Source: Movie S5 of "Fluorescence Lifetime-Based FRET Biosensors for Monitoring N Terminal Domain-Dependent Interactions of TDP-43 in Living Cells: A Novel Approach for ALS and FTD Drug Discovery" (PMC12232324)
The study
The authors build live-cell sensors of TDP-43 self-association, screen approved drugs with them, and test a selected compound, ketoconazole, in cells and in C. elegans.

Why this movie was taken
It is the vehicle (DMSO) recording for strain OW1601, which expresses human TDP-43 in all neurons. Companion movies show untreated and 10 µM ketoconazole OW1601, and the control strain OW1603 under the same three conditions. Synchronized L1 larvae were grown on drug plates (here 0.2% DMSO) for 3 days, to L4 stage, then washed and placed in M9 buffer on NGM agar in 12-well plates. After 1 min of equilibration they were filmed for 30 s. Single greyscale view of many worms; no colour reporter is shown. The file has 297 frames; no clock or scale bar is visible in the frames seen. Body bends per 30 s were counted with the wrMTrck plugin in ImageJ.

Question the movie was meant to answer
How do vehicle-treated worms expressing human TDP-43 move in liquid, and how often do they bend their bodies?

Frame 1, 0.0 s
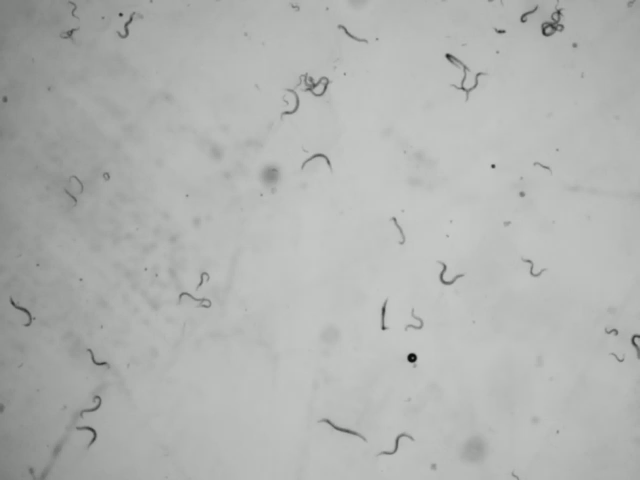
The system is the C. elegans motor circuit, read out through swimming. In the worm, cholinergic motor neurons of the nerve cords excite body-wall muscle on one side, while GABAergic motor neurons relax the opposite side. Stretch feedback passes each bend along the body. In liquid, healthy worms throw the whole body into alternating C-shaped bends; the companion DMSO-treated control worms do this steadily, about once per second. In OW1601, every neuron makes human TDP-43, an RNA-binding protein that self-associates through its N-terminal domain. Neuronal TDP-43 is known to reduce thrashing and cause coiling in this strain (PMC10163325), probably through neuronal and synaptic dysfunction while the muscle itself stays largely intact. DMSO alone should leave that defect in place, giving the baseline against which ketoconazole is judged.

At this moment the worms are caught in varied postures. One holds a smooth C-shaped arc, several carry two opposing bends in an S, and others lie nearly straight or tightly curled, some tangled together. The bends show that muscle can contract on one side and hold curvature, but a single frame cannot separate a swimming stroke from a fixed, uncoordinated posture. Body sizes also differ, so some animals may be developmentally delayed, which could itself affect bending rate.

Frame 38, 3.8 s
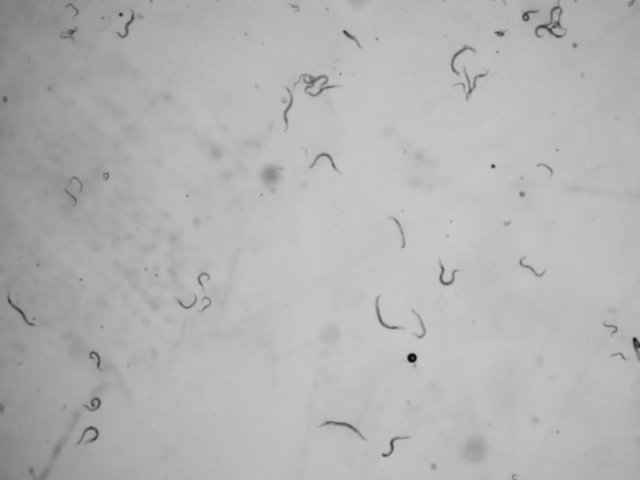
The motor circuit still alternates in these TDP-43 worms, but output differs widely between neighbours. The worm near the centre closes its arc into a tight U, passes through an S, bends to the opposite side by 2.0 s and returns to its first curvature by 3.3 s. That is one bend cycle in just under 3 s, about a third of the rate of the companion control worms. The S stage shows bends passing along the body, so excitation of one side and relaxation of the other probably still work in this animal. The bottom-left worm also reverses its curvature, while its neighbour winds into a tighter coil.

Others barely change: one long worm near the bottom only slowly arches, and at the left a thin curved animal, a straighter one beside it and a small ring almost hold their shape. With intact muscle, weak or poorly coordinated neuronal drive is the probable cause in slow movers, but delayed development, tangling or contact with the agar could contribute.

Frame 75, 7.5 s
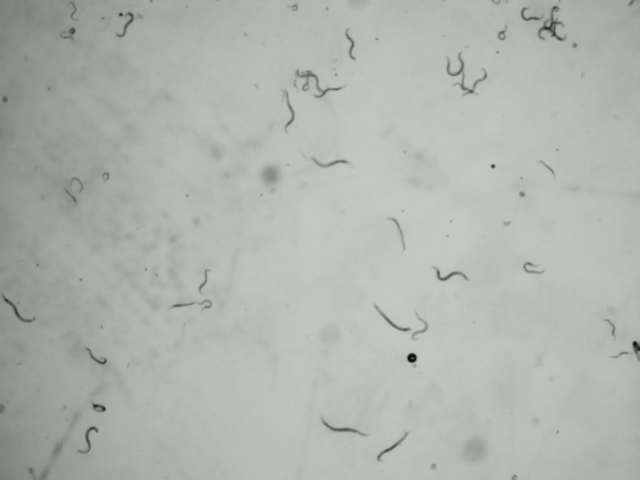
The TDP-43 worms can still switch drive from one body side to the other, but at very different paces and often incompletely. The central worm relaxes its arch, lifts only one end the opposite way at 4.2 s, then bends again to the same side until it nearly closes into a loop. Only after that does it pass through an S to a full opposite bend near 6.9 s. One attempted reversal therefore stalled before spreading along the body. Near the upper-right tangle, a worm takes most of the interval to turn one C into the opposite bend. The long lower worm is faster: it deepens and relaxes a bend on the same side about every 1.3 s, with at most a trace of opposite curvature between bends. Its rhythm runs, but alternation is incomplete.

A coiled lower-left worm stays closed, probably because one side keeps contracting or the opposite side is poorly driven. At the left the thin curved animal barely changes, but the small ring begins to open after about 5 s, so it is alive and slowly relaxing a sustained contraction.

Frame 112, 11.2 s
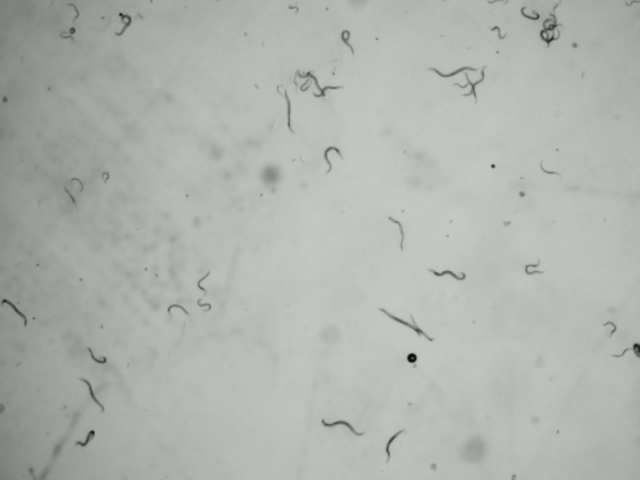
These worms keep the neural machinery for alternating bends, but slow and uneven drive still limits most of them. The central worm arches, winds into a closed loop on the opposite side, then passes through an S back to an arch, one cycle in about 3 s. The long worm lower down bends three times to its usual side about 0.8 s apart, then flips to the opposite bend within about 0.6 s, so its muscle can shorten quickly. It then lies nearly straight for most of a second, which points to intermittent motor drive, although it now overlaps a paler neighbour.

The coiled lower-left worm opens over about 2 s into a shallow S, so its coil was a prolonged but reversible contraction. Its neighbour meanwhile winds into a coil and turns edge-on, showing only a short thick line.

A several-bend worm right of centre slowly curls one end while its opposite bend flattens. This resembles crawling more than swimming, perhaps from agar contact. At the left the small ring loosens into an open hook, while the thin curved animal hardly changes.

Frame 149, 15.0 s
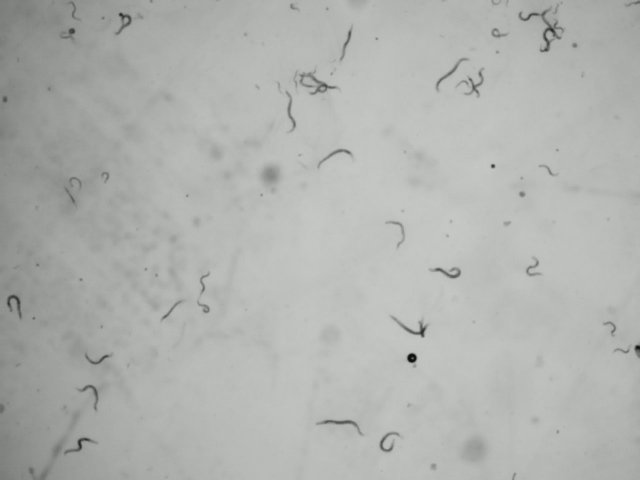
Motor output in these TDP-43 worms is still alternating but slow, and many animals spend seconds building or releasing a single bend. The central worm partly straightens near 12 s, tightens again on the same side into a closed loop by about 13 s and springs open into an S within 0.6 s. It then hooks only one end the opposite way for almost a second before arching again. Its muscle can evidently change shape fast, so the long contraction and weak reversal probably reflect poorly balanced neuronal drive to the two sides.

An upper worm takes over 2 s to uncoil and then stays nearly straight, while one at the left edge goes from straight to a deep U. The thin worm below the central animal merely deepens its arch.

The long lower worm bends to the same side and straightens twice, roughly every 1.3 s. A second, paler worm lies across its lower end, so drag may contribute to the incomplete strokes. The thin curved animal and the open hook at the left change only slightly.

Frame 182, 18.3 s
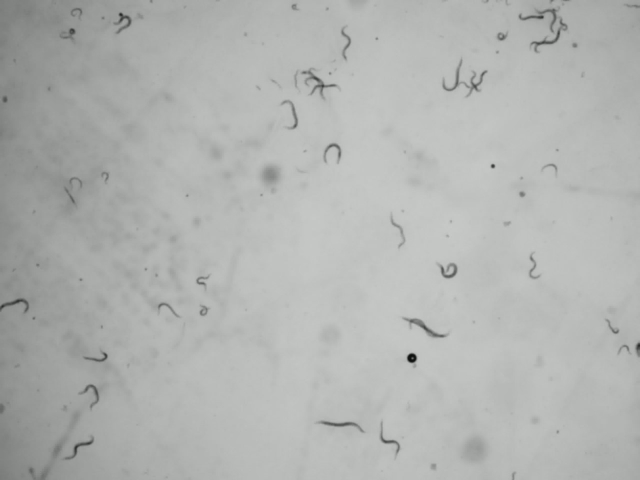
Drive to the two body sides is unbalanced in some of these TDP-43 worms. The central worm tightens its arch into a U, relaxes through an S to nearly straight, then bends into a U on the same side again. That takes just over 2 s, with no full opposite bend in between. Its rhythm generator is therefore still working, while reversal probably fails through weak excitation of one side or poor inhibition of the other. A smaller worm to the lower left does alternate: it goes from a C through an S to a closed opposite loop, then arches back within about 3 s.

Slower animals spend the whole interval on one change. The several-bend worm winds into a near spiral, while the looped worm near the bottom opens into an S, so muscle still shortens and relaxes.

The long lower worm and its paler partner slide over each other and cross, so contact forces now add to whatever drive each receives. The thin curved animal at the left and its hooked neighbour hardly change.

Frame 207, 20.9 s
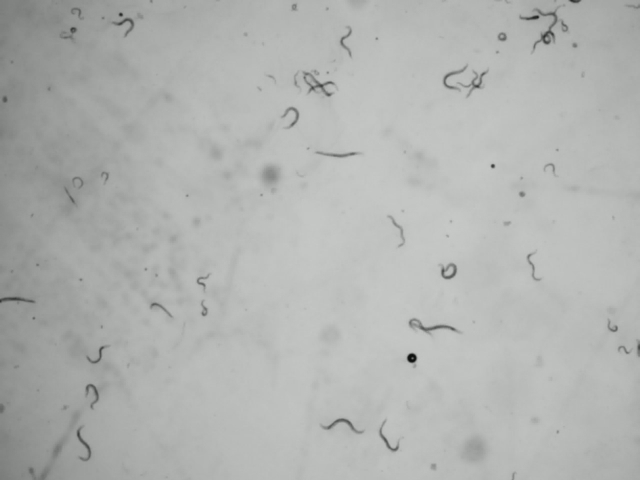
The TDP-43 worms keep producing rhythmic drive, but in some it is lopsided. The central worm relaxes from a deep U through an S to nearly straight, arches again on the same side less deeply, and straightens by 20.9 s with only a trace of opposite curvature. A second relapse to the same side, with no full reversal in any frame, supports unequal drive, probably weak excitation or incomplete inhibition on one side.

The smaller worm to its lower left flips from a C to an opposite U within about 0.6 s and is returning to an arch by the end, a full cycle in roughly 2.5 s. Its circuit alternates, but slowly. The spiralled worm stays coiled throughout, while a worm beside the upper-right tangle needs about 2 s for one reversal.

Of the thin pair at the left, one animal slowly closes into a rounder curl while its straighter partner hardly moves, so even very slow worms still contract.

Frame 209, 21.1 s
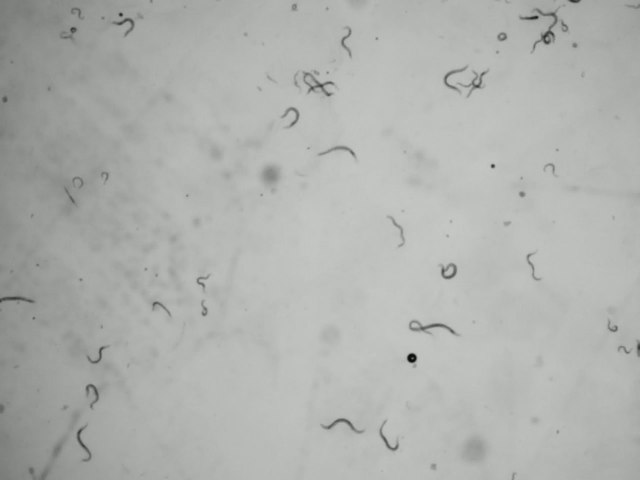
The central TDP-43 worm starts a stroke quickly, within about 0.2 s. From almost straight, with a trace of the opposite curve, it first hooks one end downward while the rest stays nearly flat. The bend then spreads along that half of the body into an arch. This order suggests that drive begins near one end, probably the head, and is passed along the body, as expected of a bending wave in which stretch feedback recruits the next segments.

The arch forms on the same side as before, supporting lopsided drive. Its speed shows that muscle and local excitation can work fast, so pauses and weak reversals probably lower this worm's bend count more than slow contraction does.

The long lower worm deepens its arch, and the smaller worm to its left bends more sharply. The coiled worm and most others barely change, which is uninformative over so short a time.

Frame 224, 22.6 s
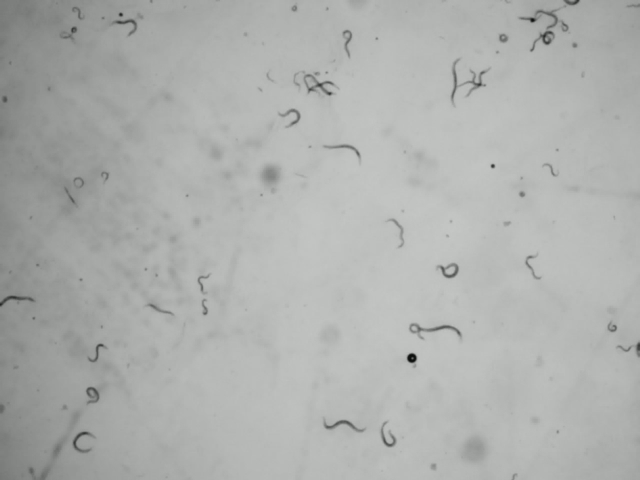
The central TDP-43 worm now runs its quickest full cycle so far, about 1.5 s from one stroke onset to the next, still slower than the roughly one per second of the companion control worms. It deepens its arch into a U, then its leading end flicks the other way. That reversal travels back through an S until the whole body carries a shallow opposite bend by 22.3 s, and the same end then hooks again. Each new bend thus starts at one end, probably the head, and is passed along.

The long lower worm runs the same sequence, its free end bending up and then down again, while its other end lies against the small looped neighbour, so contact may limit it. The smaller worm to its left covers most of a cycle.

This stroke is faster and better reversed than the central worm's previous ones, so its drive varies from cycle to cycle; the shallower opposite bend still suggests lopsided drive.

The coiled worm barely moves, and the bottom-left worm spends the interval going from S to C, so drive varies strongly between animals.

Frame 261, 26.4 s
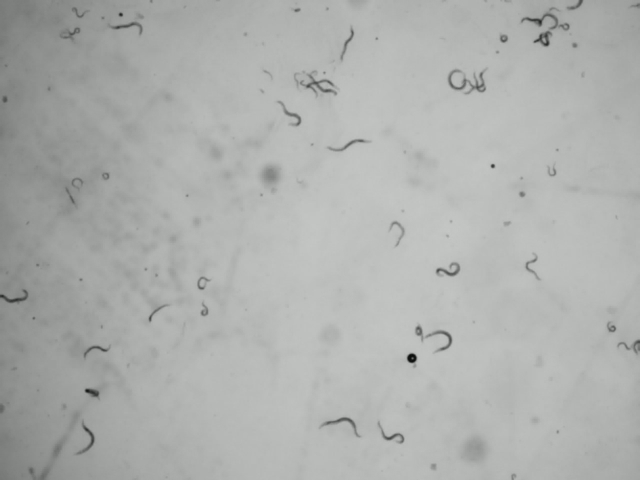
The central TDP-43 worm can drive both body sides strongly. It arches by 23.2 s, its leading end flicks over as the body slowly flattens through a shallow S, and by 25.7 s it holds a deep U on the opposite side, reversing again by 26.4 s. This weakens the lopsided-drive idea for this animal; its bend depth and speed probably vary from stroke to stroke.

The long lower worm separates from the small ringed neighbour at the start of the interval. Once free, it arches, straightens and arches again on the same side, without a full reversal between bends, so tangling alone does not explain its incomplete alternation.

The bottom-left worm starts to reverse, falls back to its C, then succeeds, as if competing drives briefly stall. The spiralled worm needs nearly 4 s to loosen into an S. The lower-left worm tightens its coil and tips edge-on, so it looks like a compact bundle; sustained contraction of one side is probable. Coiling is known in this strain and is also seen in worms with abnormal cholinergic signalling (PMC10163325). The small hook at the left closes back into a ring.

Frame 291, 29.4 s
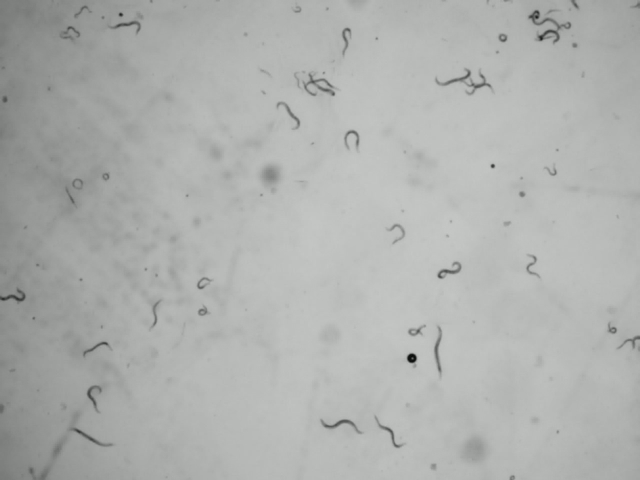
These TDP-43 worms end the recording with their bending rhythm intact but slow, and often incomplete. The long lower worm closes into a U, straightens through a shallow S, returns to a U on the same side 2 s after the first, and straightens again with only a trace of opposite curvature. This happens free of entanglement and without any full reversal in between, so weak drive to one side is probable. The central worm hooks one end the opposite way, then arches and holds a deep U for about 0.5 s, so its strokes also stay uneven.

The compact lower-left bundle unwinds into an open hook over about 2 s, and a ringed worm by the upper-right tangle extends into a shallow S. Their contractions were prolonged but reversible. The formerly spiralled worm only drifts within its S.

This vehicle-treated group is therefore slow and variable; attributing that to TDP-43 rather than DMSO, development or agar contact needs the companion recordings.

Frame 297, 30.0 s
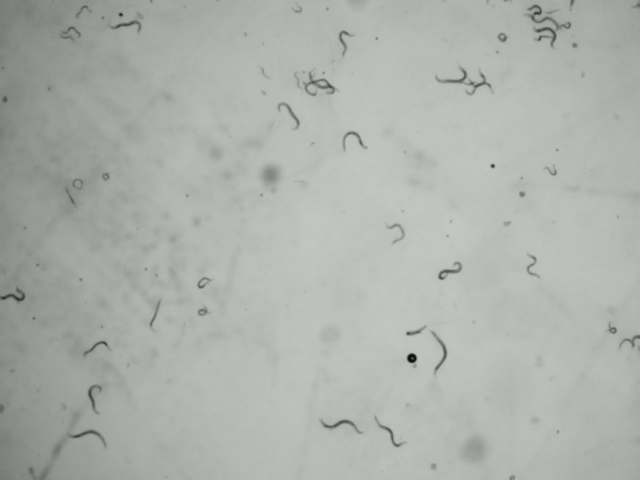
Several TDP-43 worms start strokes fast even as the recording ends, so in these animals the slow overall rhythm probably comes from pauses and incomplete reversals, not slow muscle. The bottom-left worm turns from a nearly straight, slightly bent body into an arch within about 0.1 to 0.2 s, tightens it, then is opening it again by 30.0 s.

The long lower worm goes from its trace of opposite curvature straight back to a C on its usual side, its lower half bending first. No opposite stroke intervenes, which supports weak drive to one side. The central worm opens its deep U as one end flicks outward, as its earlier reversals began.

The small looped neighbour shrinks to a short line, probably by rolling edge-on, so this need not be a bend. The formerly spiralled worm holds an S with hardly any change, so bend counts should vary widely between animals.

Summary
Swimming depends on cholinergic motor neurons contracting muscle on one side of the worm while GABAergic neurons relax the other, and on each bend passing along the body. In these vehicle-treated worms, which make human TDP-43 in all neurons, that circuit still works, but slowly and unevenly. The central worm is arched at 0 s, closes into loops and passes through S shapes by 15 s, then is nearly straight at 20.9 s. At 21.1 s it hooks one end within about 0.2 s, and by 22.6 s it has completed a cycle in about 1.5 s; most of its other cycles take 2 to 3 s. Other animals take seconds over one change: the spiralled worm is coiled from about 17 to 23 s, loosens into an S by 26.4 s and is still an S at 30.0 s. The small ring at the left opens to a hook between about 5 and 10 s and closes again between 23 and 26 s, so even the slowest animals can be alive and contracting.

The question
The worms bend in alternating C and S shapes, with long pauses, prolonged coils and incomplete reversals. Among 13 worms that could be followed, the median is about 5 to 6 full cycles in 30 s, ranging from 1 or 2 to about 15; the central worm makes about 12. The same measure in the companion DMSO-treated OW1603 recording gives a median of about 26 (8 worms), roughly one cycle per second. Vehicle-treated TDP-43 worms therefore bend at about a fifth of the control rate, close to the roughly 16% the authors report. Untreated OW1601 worms give about 6 (15 worms), so DMSO is unlikely to be the cause. These are single recordings, and tangling and possible agar contact also slow some animals. Reduced thrashing and coiling are known in this strain (PMC10163325).

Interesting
First, some worms bend mainly to one side. The long lower worm repeatedly bends one way, straightens, then bends that way again (23 to 30 s) even after it is free of its neighbour, with at most a trace of opposite curvature. The central worm makes about eleven deep bends to one side but only about six to the other. This could mean unequal dorsal and ventral drive. I am fairly sure of the pattern, but unsure of the cause. Calcium imaging of dorsal and ventral muscle alongside curvature tracking would test it.

Second, a worm near the bottom stays in place with two or three shallow bends, yet it is not still: it is nearly straight at first, S-shaped by about 9 s, straight again by about 17 s and S-shaped from 20 s. One slow undulation thus takes roughly 10 to 12 s, unlike its swimming neighbours. It could be pressed on agar and crawling, nearly quiescent, or poorly driven. My confidence in a neural cause is low. Prodding it, deepening the liquid and filming for longer would separate these.

Third, body sizes differ widely despite synchronization, and the tracked TDP-43 worms are typically about three quarters the length of the control worms. Untreated OW1601 worms are similarly short, and DMSO up to 0.5% is reported to be compatible with normal development times (PMC9494168), so the solvent is an unlikely cause. TDP-43 may delay growth, perhaps by impairing feeding, since pharyngeal pumping is moderately reduced in this strain (PMC10163325), or some animals may be stray larvae. Measuring vulval stage and pumping in both strains, then comparing bend rates at matched stage, would test it.

